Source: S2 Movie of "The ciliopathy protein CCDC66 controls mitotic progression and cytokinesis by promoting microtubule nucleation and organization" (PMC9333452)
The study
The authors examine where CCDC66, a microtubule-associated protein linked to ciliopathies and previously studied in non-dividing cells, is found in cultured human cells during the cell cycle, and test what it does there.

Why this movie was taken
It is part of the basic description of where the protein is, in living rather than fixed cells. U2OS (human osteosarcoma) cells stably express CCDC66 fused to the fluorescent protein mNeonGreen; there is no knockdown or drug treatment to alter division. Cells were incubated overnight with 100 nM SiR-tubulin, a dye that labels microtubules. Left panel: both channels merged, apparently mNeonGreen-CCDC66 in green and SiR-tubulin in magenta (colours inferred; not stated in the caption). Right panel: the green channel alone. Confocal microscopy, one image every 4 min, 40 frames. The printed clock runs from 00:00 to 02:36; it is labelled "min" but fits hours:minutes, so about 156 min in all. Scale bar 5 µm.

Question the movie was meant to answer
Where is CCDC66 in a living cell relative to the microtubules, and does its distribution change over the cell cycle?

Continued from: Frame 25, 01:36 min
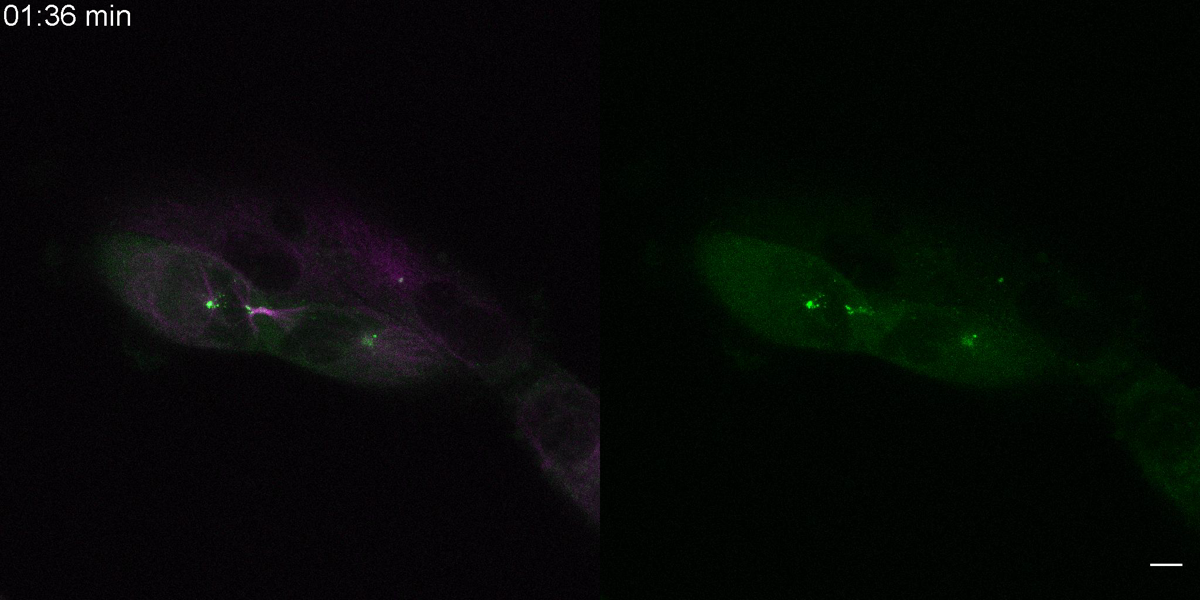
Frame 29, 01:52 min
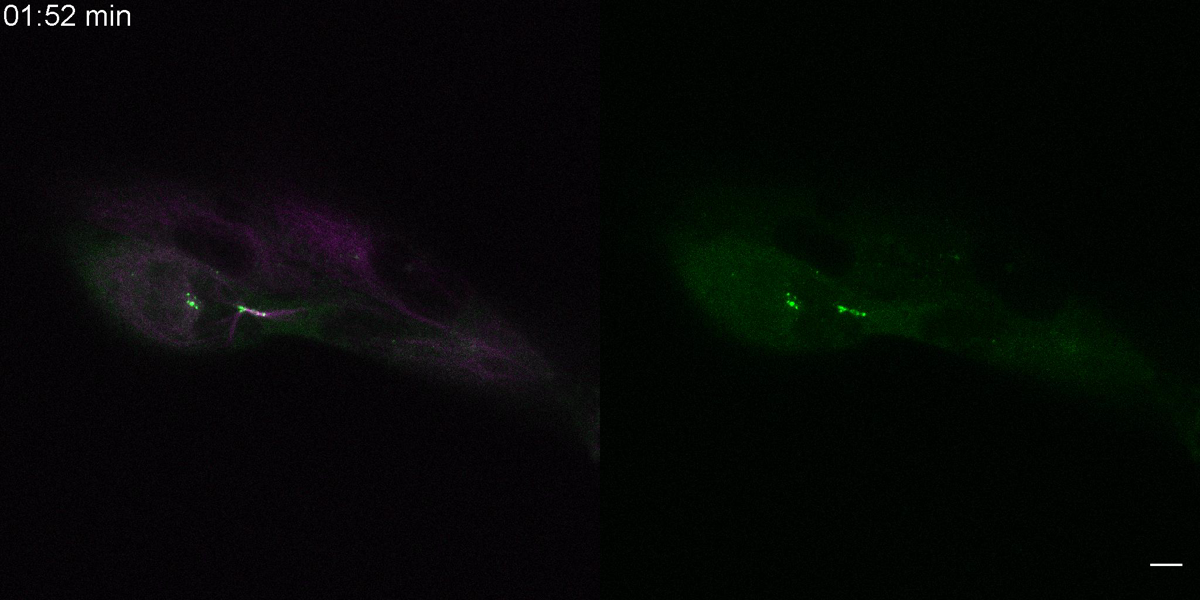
The daughters keep spreading apart while their bridge matures, and CCDC66 now associates more extensively with its microtubules. The foci at the upper daughter's end and the dimmer stretch beyond them brighten into one string, growing from about 3 to nearly 5 µm along the dense part of the bundle by 01:48. This alignment weakens the idea of satellites merely gathering beside the bridge, though satellites strung along it remain possible. By 01:52 the string is brighter at its two ends than in its middle, a first hint of two midbody flanks. The protein may help hold these microtubules together. SiR-tubulin stays continuous along the bundle, with no separate midbody centre, so abscission is not seen.

The lower daughter stretches away from its sister and forms long microtubules along its axis, probably as it migrates. Its centrosomal CCDC66 dims by 01:40 and is hard to find by 01:48, through loss of focus or satellite scattering. The upper daughter keeps its cluster, which loosens into several granules by 01:52, so centrosomal and bridge pools coexist. Both nuclei still exclude CCDC66.

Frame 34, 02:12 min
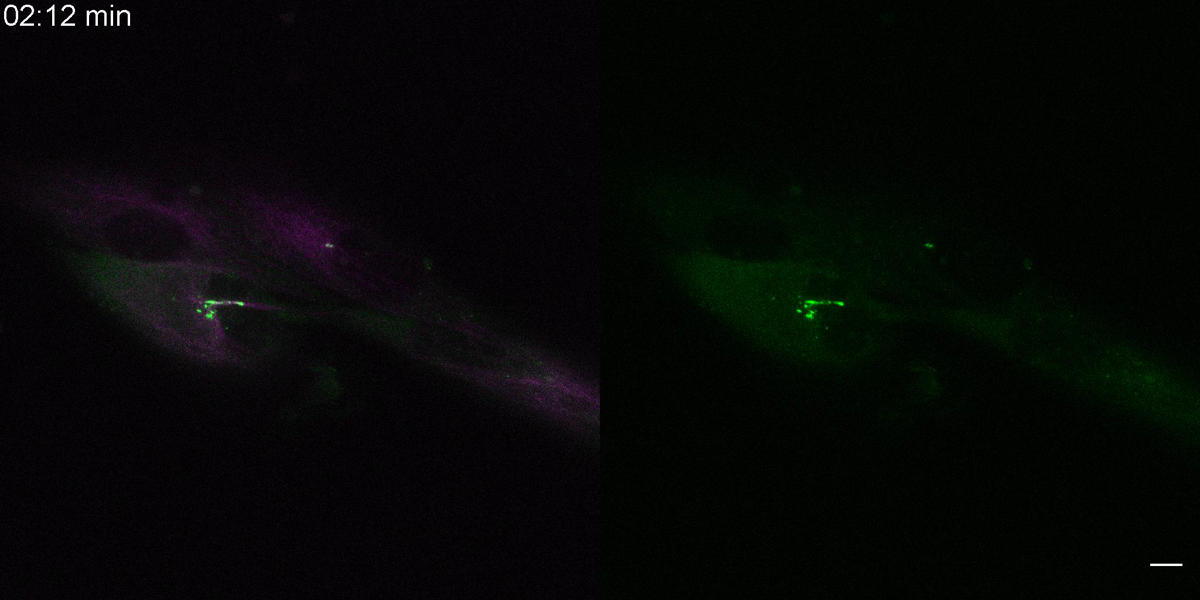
The upper daughter's centrosomal CCDC66 and the bridge come together while the daughters remain connected. The gap between the granule cluster and the bridge's near end shrinks gradually from about 7 µm to almost nothing by 02:12, with the bridge shifting more than the cluster. In other cells the centrosome can move to the bridge before abscission, though its role there is debated. Migration of the daughters could also produce this approach.

CCDC66 now decorates about 6 µm of the microtubule bundle, up from nearly 5 µm, and stays brighter at both ends than between them; the ends may be the two flanks of the midbody. SiR-tubulin stays strong across the dimmer middle, so the microtubules there are still continuous. The bundle continues toward the lower daughter with little CCDC66, so binding is still selective. Abscission is not seen.

One or two CCDC66 dots appear in the lower daughter between 01:56 and 02:04, so its earlier dimming was probably partly loss of focus. In an adjacent interphase cell, a short CCDC66 rod reappears within dense microtubules, probably at its centrosome.

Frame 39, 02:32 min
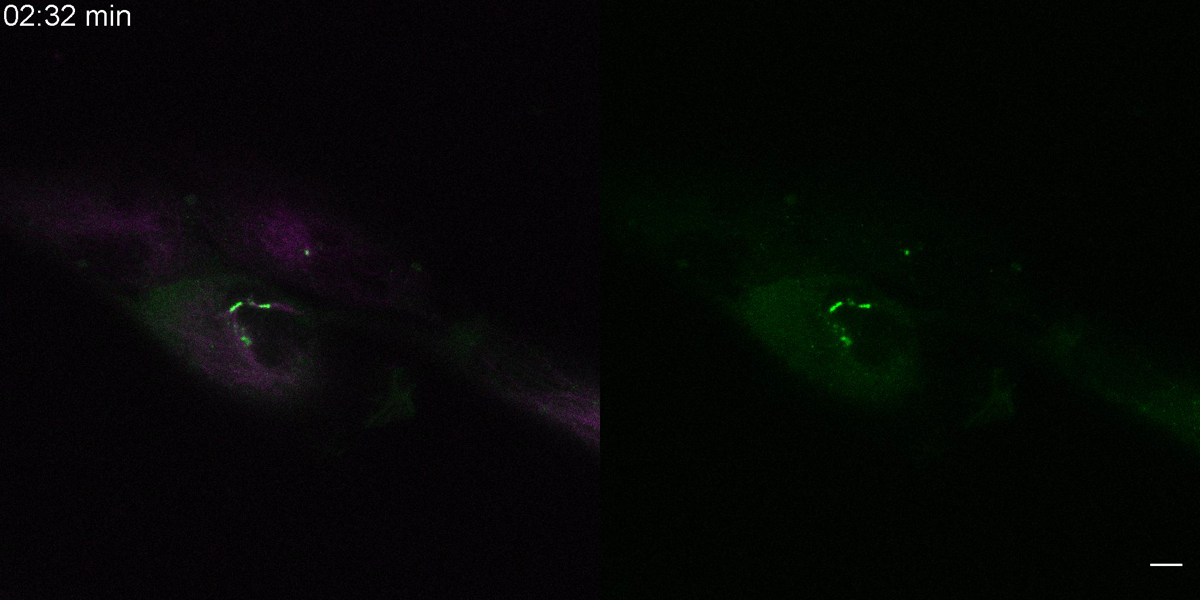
The daughters keep their post-mitotic bridge remnant, and CCDC66 on it now separates into two bright stretches, each about 2–2.5 µm long. They flank a dimmer, roughly 2 µm stretch that holds a small spot of weak CCDC66 and SiR-tubulin. This favours the earlier reading of two midbody flanks with the dense midbody centre between them.

The microtubules also weaken at one point. SiR-tubulin runs through the dim stretch until 02:24, but by 02:28 it falls to about a third of the flanking level over roughly 1 µm, beside the flank farther from the lower daughter, and the bundle bends there. Severing on one side of the midbody could do this, and would release tension. The upper daughter's nucleus pushing beneath the bundle, or a bent piece leaving focus, could too. The SiR-tubulin tail toward the lower daughter is hard to trace beyond that nucleus, so abscission cannot be confirmed.

CCDC66 granules move away from the bridge to about 5 µm, along a microtubule-rich strip beside the nucleus, probably as satellites on these tracks. The earlier meeting was therefore transient, which weakens stable centrosome docking before abscission and favours cell and nuclear movement. That nucleus, now larger and rounder, still excludes CCDC66.

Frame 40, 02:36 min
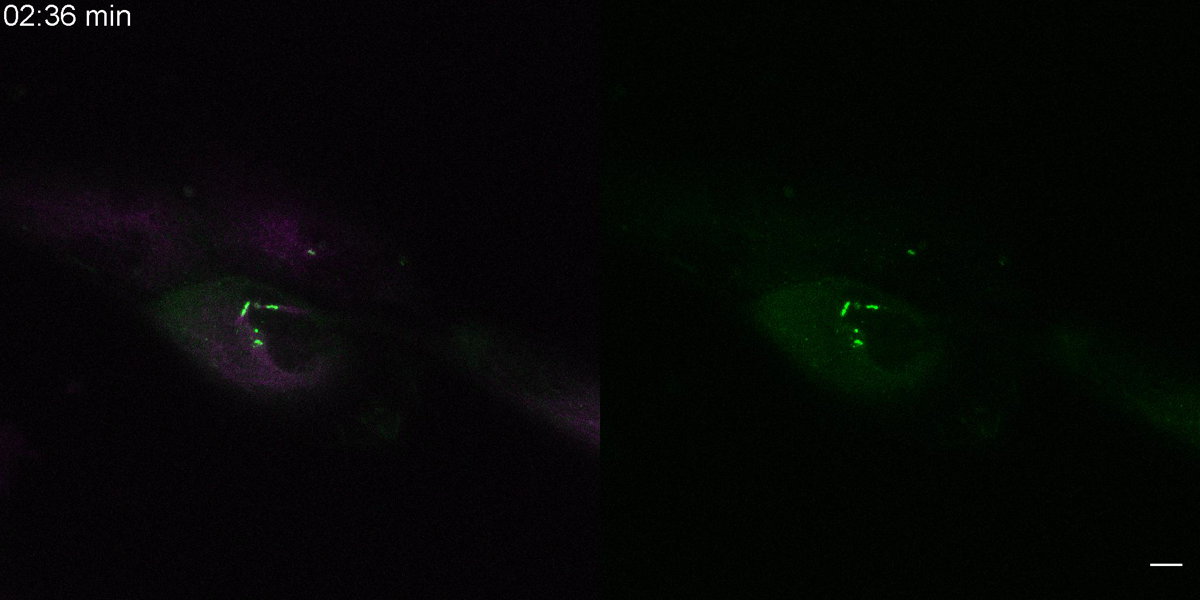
The daughters stay in late cytokinesis, with the bridge remnant still present and no confirmed abscission. The two CCDC66 stretches keep their lengths and a gap of a little over 2 µm, although bridge and cell shift together by 1–2 µm, so CCDC66 is probably held stably on the two midbody flanks. The stretch farther from the lower daughter tilts more steeply, sharpening the kink at the point where SiR-tubulin stays weak. A slack or partly severed bridge would allow this, but nuclear pressure or cell movement could also bend it. SiR-tubulin still extends only a few micrometres beyond the other flank.

Near the nucleus, the loose CCDC66 granules resolve into a compact cluster and a round dot about 2 µm apart, with fewer small puncta. Satellites may be gathering at the centrosome, or focus may have changed; the cluster remains about 5 µm from the bridge.

Across this division, CCDC66 moves from a centrosome–satellite-like cluster to the spindle poles, with a weaker pool along the spindle, then the midzone and bridge microtubules, with the centrosomal pool rebuilt alongside. What it does there needs perturbation.

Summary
A dividing cell replaces its interphase microtubule array with a spindle, then with a bundle between the daughters, and CCDC66 changes partners along the way. Until 00:28 the flattened cell holds CCDC66 in clumps, probably centriolar satellites around the centrosome, plus a diffuse cytoplasmic pool. The clump splits at 00:32, probably in prophase. By 00:36 the cell rounds up and dismantles its long microtubules. By 00:44 it has a bipolar spindle with CCDC66 bright at both poles and weaker along the fibres, and most clumps have dissolved. The spindle holds about 10 µm from 00:48 to 01:00; anaphase probably starts near 01:04, and by 01:08 the poles are about 16 µm apart and a furrow is forming. From 01:12 CCDC66 appears on the compacted midzone, while granules rebuild around the centrosomes from 01:16. The centrosomes draw in to about 13 µm at 01:20, then part as the daughters respread. By 02:12 CCDC66 covers about 6 µm of bridge microtubules. By 02:32 it forms two stretches flanking a dim centre, probably the midbody, and from 02:28 SiR-tubulin thins beside one flank, where the bundle kinks. Abscission is never confirmed.

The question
The movie answers this clearly for the main sites in one cell, and partly overall. CCDC66's distribution changes with the cell cycle: a centrosome–satellite-like cluster with little on the interphase lattice (00:00–00:28), spindle poles with a weaker spindle pool about 30% above the cytoplasm (00:44–01:04), then midzone and bridge microtubules (01:12–02:36) alongside a rebuilt centrosomal cluster. The 01:08 frame marks the handover, with polar foci and only a broad signal between them that does not trace the midzone bundles. Bleed-through is unlikely to explain the spindle pool, because an equally bright spindle without the fusion, in the RPE1 movie, shows none. Centrosome, satellite and midbody identities rest on position, as no marker is present. Overexpression could enlarge clumps, and SiR-tubulin can stabilise microtubules. Function is not tested.

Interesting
1. CCDC66 concentrates on the midzone late: at 01:08 the signal between the poles is broad and does not follow the bundles, but the compacted bundle gains it from 01:12 and carries about 3 µm by 01:20. Falling mitotic kinase activity or PRC1 may permit binding, or compaction may simply concentrate a weak signal. The timing is fairly sure, the cause a guess. Faster imaging with PRC1 depletion, CDK1 inhibition and phospho-site mutants would test it.

2. The two poles carry unequal CCDC66 through mitosis, becoming nearly equal by 01:20, and the lower daughter regains granules first, around 01:16. Older and younger centrosomes may recruit it differently, but focus could mislead. Confidence is low to moderate. Z-stacks with a mother-centriole marker such as CEP164, in many cells, would test it.

3. The upper daughter's granules nearly touch the bridge at 02:12, then lie about 5 µm away by 02:32; meanwhile the bridge loses much of its SiR-tubulin beside one CCDC66 flank at 02:28. The sequence is visible; whether the visit delivers CCDC66 or precedes severing is a guess, and cell movement could produce both. Photoconverting the centrosomal pool, with centriole and ESCRT-III markers, would test it.

